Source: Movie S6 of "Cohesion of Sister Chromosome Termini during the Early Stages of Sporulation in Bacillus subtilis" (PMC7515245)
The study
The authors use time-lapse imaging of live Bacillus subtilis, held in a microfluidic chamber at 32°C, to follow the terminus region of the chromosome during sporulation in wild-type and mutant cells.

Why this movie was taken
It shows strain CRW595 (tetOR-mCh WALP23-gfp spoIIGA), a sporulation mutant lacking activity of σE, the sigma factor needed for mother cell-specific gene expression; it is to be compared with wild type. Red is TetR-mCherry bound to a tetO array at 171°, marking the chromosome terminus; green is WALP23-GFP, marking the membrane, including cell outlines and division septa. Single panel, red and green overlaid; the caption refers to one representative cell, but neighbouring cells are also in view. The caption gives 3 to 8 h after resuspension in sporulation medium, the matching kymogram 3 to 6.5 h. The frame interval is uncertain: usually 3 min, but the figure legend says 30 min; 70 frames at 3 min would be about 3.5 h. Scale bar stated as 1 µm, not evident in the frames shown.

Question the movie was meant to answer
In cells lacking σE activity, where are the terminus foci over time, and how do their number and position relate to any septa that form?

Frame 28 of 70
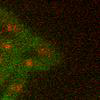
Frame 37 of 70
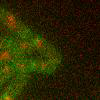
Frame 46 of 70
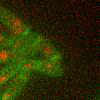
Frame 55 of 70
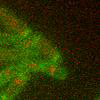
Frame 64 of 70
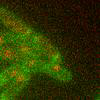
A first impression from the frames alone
The terminus visits the two polar septa one after the other, leaving the first only after the second has formed. The frames show the TetR-mCherry focus moving from mid-cell to the first WALP23-GFP septum by about frame 36. It stays beside that septum while a second one appears at the other pole (about frames 39-42), then crosses the mother cell from about frame 44 and reaches the second septum by about frame 50. Both septa hold their positions, so cell displacement does not explain the traverse. From established knowledge, SpoIIIE pumps trapped DNA into the forespore with the terminus last, and σE-negative cells can make two forespores. The inference is that paired sister termini are drawn together to the first pump, one copy enters, and the other is held there until the second pump has taken in the rest of its chromosome. The alternative is one unresolved locus pulled first by one pump and then by the other. The long stay at the first septum against the short stay at the second is not explained by the background.

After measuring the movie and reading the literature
Chromosome end visits two spore walls in turn
In one tracked Bacillus cell of a mutant that builds a wall at both ends during sporulation, the last part of the chromosome goes to the first wall, stays about half an hour, then crosses to the second wall and disappears, as the authors already describe (10 of 10 cells) and plot.

When Bacillus subtilis sporulates, a pump called SpoIIIE reels one chromosome into the small prespore, the terminus last. Cells without sigma-E activity build a second polar septum, so the other chromosome can be pumped into a second prespore. The reader described the terminus visiting the two septa in turn, and proposed that one copy is held at the first until the second pump works.

Holding, and the cause of the crossing, cannot be tested here: no experiment blocks the second septum, or SpoIIIE after the first septum. What can be tested is the path. In the 1 cell of this file that can be followed between both septa, the description is correct. The first septum appears at about frame 27 and the second at about frame 38. The focus touches the first at frames 34-36, stays beside it to frame 43, crosses about 20 pixels by frame 50 and is lost at the second. The septa barely move and there are no splices.

Did one of two copies enter at the first septum? The focus signal while crossing is 0.71 (0.54-0.94) of its value before. The same measure gives 0.69 in a wild-type cell, where one copy leaves, and 1.05 in a spoIIIE36 cell, where none does. This favours loss of one copy. Against it, Gaussian-fit intensities show no significant fall, and the step between the first septum and the crossing alone is borderline, 0.81 (0.66-1.00). With one cell each and compressed images this is support, not proof.

The best explanation is sequential pumping into two prespores. A second copy with nothing pulling on it would wait just as one that is held. In 4 of 9 wild-type cells the terminus leaves the septum with no second septum reported, so strict holding is unlikely. A small shift away from the first septum is present at frames 41-43, after the second septum begins.

All of this is in the source paper. Figure 4 plots what appears to be the same cell with both septations and both translocations marked. The text says the remaining focus moves rapidly back across the cell after the second septum forms and disappears there, in 10 of 10 cells, with timings. The Discussion gives the same mechanism and relates the wait to the second septum. The nearest other paper opened, on SpoIIIE in a sigma-E mutant, reports many disporic cells and unimpaired DNA translocation but, in the passages read, no terminus tracking. The finding is real, is the movie's intended result, and scores low.

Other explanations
(1) One unresolved locus or still-joined pair is pulled to S1 and then back by S2, with nothing entering S1: about 5%. For: fitted intensity shows no significant fall; transit/S1 interval reaches 1.0. Against: aperture signal falls as in wild type and not as in spoIIIE36; the paper's prespore-made TetR shows transfer in wild type (Fig. 3), not tested in this mutant.
(2) Focus released from S1 and wandering: about 3%. For: in 4 of 9 wild-type cells the mother-cell terminus leaves the septum (Fig. S3), so leaving needs no second septum; there is a small shift off S1 at frames 41-43. Against: steady one-way motion ending in loss at S2.
(3) A second terminus in another focal plane approaching S2 independently: under 3%. Against: the crossing is continuous and no frame shows one focus at each septum. Not excluded in single-plane data.
(4) Drift, focus change or bleaching: under 1%. Against: stable septa; a neighbouring focus stays bright at frames 67-70.

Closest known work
PMC7515245 (opened): the source itself; same movie, observation and explanation. It does not claim active holding, and I found no intensity measurement in the passages read. PMC4423119 (opened): nearest other paper; sigma-E mutant makes many disporic sporangia without impaired DNA translocation; no terminus tracking in the passages read. PMC7780723 (opened): SpoIIIE review; nothing on disporic terminus dynamics in the passages read. Bogush 2007, cited in the source, was not opened. Left as new: only the untested idea of holding, and a small intensity check that agrees with the authors.

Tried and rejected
Drift, splices and display artefacts checked and rejected. Halving measured by Gaussian fit (no significant fall) and by aperture (fall to 0.71 of the starting value). Control added: wild type 0.69, spoIIIE36 1.05, so the aperture measure can see the loss of one of two copies, though it does not give exactly 0.5. Upper-left neighbour: 0.87 (0.69-1.06) while moving, then 0.19 after loss; supports arrival and loss at one septum only. Lower neighbour not usable: the cell moves off the line and another focus enters it.

